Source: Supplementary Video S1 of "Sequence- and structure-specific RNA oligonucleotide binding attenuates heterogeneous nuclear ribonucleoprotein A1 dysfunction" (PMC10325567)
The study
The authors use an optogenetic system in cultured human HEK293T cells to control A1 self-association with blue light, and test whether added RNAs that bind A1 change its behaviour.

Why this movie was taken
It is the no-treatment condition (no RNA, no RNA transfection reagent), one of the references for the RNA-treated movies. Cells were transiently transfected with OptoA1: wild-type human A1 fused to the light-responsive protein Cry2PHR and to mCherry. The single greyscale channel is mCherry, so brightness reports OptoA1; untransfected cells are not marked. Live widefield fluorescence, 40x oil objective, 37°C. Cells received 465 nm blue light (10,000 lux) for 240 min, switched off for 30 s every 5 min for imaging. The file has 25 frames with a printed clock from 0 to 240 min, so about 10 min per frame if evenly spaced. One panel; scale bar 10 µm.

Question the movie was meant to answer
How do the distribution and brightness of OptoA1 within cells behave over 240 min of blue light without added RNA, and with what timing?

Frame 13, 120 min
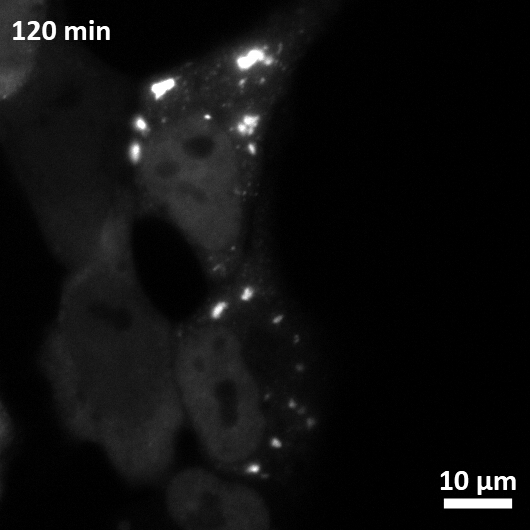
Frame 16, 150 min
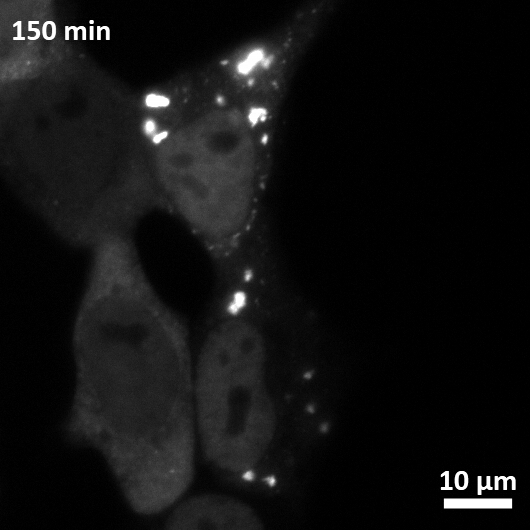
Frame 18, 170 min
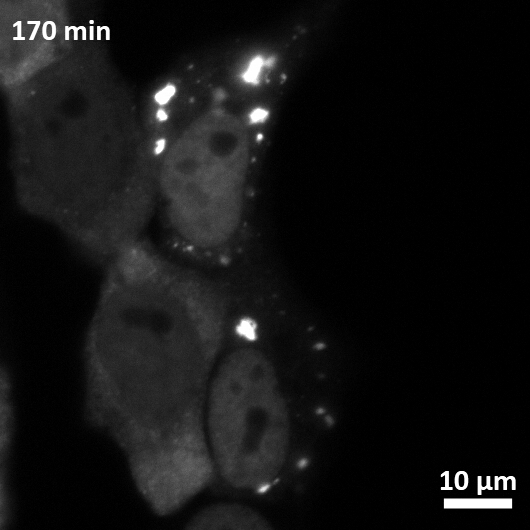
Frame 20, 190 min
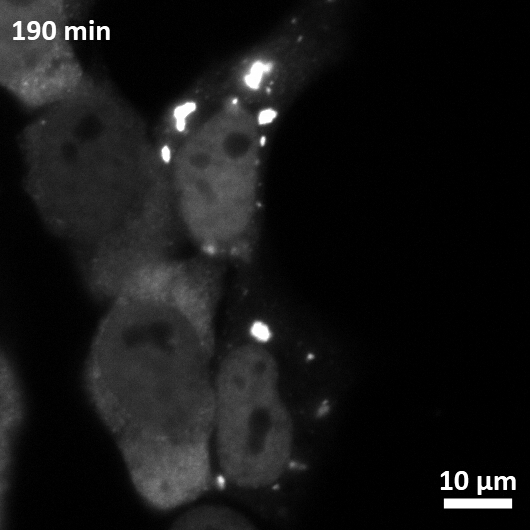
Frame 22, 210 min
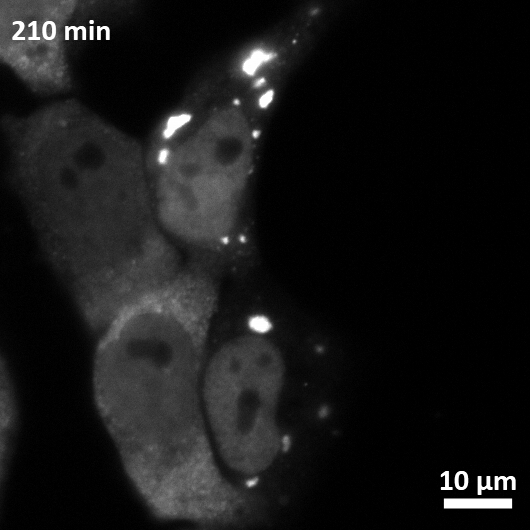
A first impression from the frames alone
Cells split into two states with opposite nuclear:cytoplasmic balance; a bright cytoplasm stays finely grained without forming large bodies. Seen: after clustering, the central cell and rear neighbour keep dark cytoplasm around a few saturated bodies and a nucleus that keeps brightening. The dim cell beside the rear neighbour does the reverse: from about 130 min its cytoplasm exceeds its nucleus, keeps brightening and stays finely grained to 240 min, although it becomes brighter than the central cell's cytoplasm was at 20-40 min. That appearance resembles the central cell's short grainy stage at 30-40 min, held for well over an hour. Known: A1 is mainly nuclear and shuttles. Inference: this cell may be held before coarsening, with small oligomers too large or too masked for efficient import but unable to merge. Its OptoA1 may also differ because much of it was made under continuous light. Cytoplasmic RNA, cell-cycle state, cleaved fusion or cell thickness could matter instead. A shared concentration threshold fits poorly.

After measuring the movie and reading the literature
One cell stays grainy beside two clumped cells
In one movie under blue light, two of four measured cells packed the RNA-binding protein hnRNPA1 into a few large clumps and emptied the rest of their cytoplasm, while one late-brightening neighbour filled its cytoplasm with faintly grained protein and had no compact large clump when the movie ended.

The tests that would settle the cause (cell volume, oligomer size, nuclear import, a longer movie) cannot be run on this file. What can be said is what four cells look like.

Two of the four, the central cell (C) and the rear neighbour (R), gather OptoA1 into a few bodies. Their remaining cytoplasm falls to 0.19 and 0.17 of nuclear brightness by 240 min while the nucleus keeps brightening. One cell, the late-brightening D, does the reverse: its cytoplasm is 1.4-1.9 times its nucleus from 140 to 240 min. At 220 min R and D have nuclei of 65 and 69 but cytoplasm of 9 and 111. Thickness alone is unlikely to explain that, though no volume was measured. The fourth cell, F, leans the same way and falls to 0.90 in its last reading, so 'two states' rests on one clear cell.

D's grain is weak. In its lower cytoplasm it is roughly 1.4-2.5 times its own nucleus and flat from 100 to 240 min while brightness rises fivefold, and stays below C's at 40 min. Some other nuclei score as high, R's more so. D's upper pole gains grain unevenly from 140 min and is highest at the end. D has no saturated pixel, but a threshold still returns a 7.2 um2 component in its perinuclear crescent.

C also had a brighter cytoplasm than nucleus, from 30 to about 60 min, before it emptied; R did so in one reading. D may therefore be earlier or slower on the same path, which I favour at 0.55. Against this, D passed R's clustering grey level more than two hours before the end, and C took only 30-40 min from grain to bodies. Arrest, poor import and a cleaved fusion remain untested.

In other movies the reversed balance is clear in 0 of 5. A granular cell beside one with bodies appears in 2 of 5: Video 2, until the cell rounds up, and Video 7, with RNA added.

The paper prints this field in Fig 1B without comment on D in the passages read, describes few-large and abundant-small clusters as a treatment effect, and includes only cells with two distinct clusters in its kinetics. The nearest opened result is light-driven TDP-43 filling zebrafish neuron cytoplasm without foci. What remains new is one untreated OptoA1 cell, worth a count in many.

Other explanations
1. Arrest before coarsening (first reader's view), about 0.25. For: D's flat lower-pole grain; Video 7's lower cell granular 70-240 min. Against: D's upper pole is still gaining grain at the end; the movie ends; Video 7 had RNA added; one D cell.
2. Part of D's protein clusters poorly (cleaved fusion, or held by cytoplasmic RNA), about 0.15. For: high diffuse cytoplasm. Against: the printed mCherry blot strip shows one band, but this is a population lysate and a cropped strip, so weak evidence. Untested in D.
3. Optical, as the whole cause, about 0.05. For: widefield, no volume marker, R's cytoplasm ROI near a thin edge. Against: 12-fold cytoplasm difference at equal nuclear brightness; nucleoli sharp in both; C reverses its own ratio in time.
4. One shared concentration threshold: a poor fit in grey levels (R clustered at about 15-22, D not at over 100), but not excluded without volume and oligomer concentration.

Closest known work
Nearest: PMC7035286 (opened, passages): light moves CRY2olig-TDP-43 into the cytoplasm of zebrafish motor neurons without foci for up to 4.5 h, while muscle cells form foci. Same: cytoplasmic build-up without bodies. Differs: another protein, and a difference between cell types.
PMC7998649 (opened, passages): same OptoA1 system; wild type mainly nuclear in the dark, clusters only cytoplasmic, size and number altered by mutation. No within-field split in the passages read.
PMC10325567 (source, opened): few-large versus abundant-small clusters as a treatment effect.
PMC5482817 (opened, passages): CRY2 clustering depends on concentration, which predicts the opposite of D versus R in grey levels.
PMC10427612 and PMC9860449 (abstracts only): small clusters before condensation; Kap-beta2 import and chaperoning of hnRNPA1.
Left as new: one untreated OptoA1 cell with a brighter, body-free cytoplasm beside two clustered cells.

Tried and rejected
A linear noise model from nuclear ROIs gave negative variances and was dropped; each cell's own nucleus served as floor, and the measure did detect C's visible grain. Whole-cell sums (D 1.74 million, R 0.81 million at 240 min) are not used: R saturates and masks are rough. The constant 1.15 um2 component in Video 7's lower mask is most likely printed scale-bar text. Video 3's 60-min cytoplasm ROI and several Video 7 upper ROIs fell on empty ground and were discarded. My earlier wording that D's upper pole gains grain 'steadily', and that both C and R had a half-hour cytoplasm-bright stage, was too strong and is corrected.

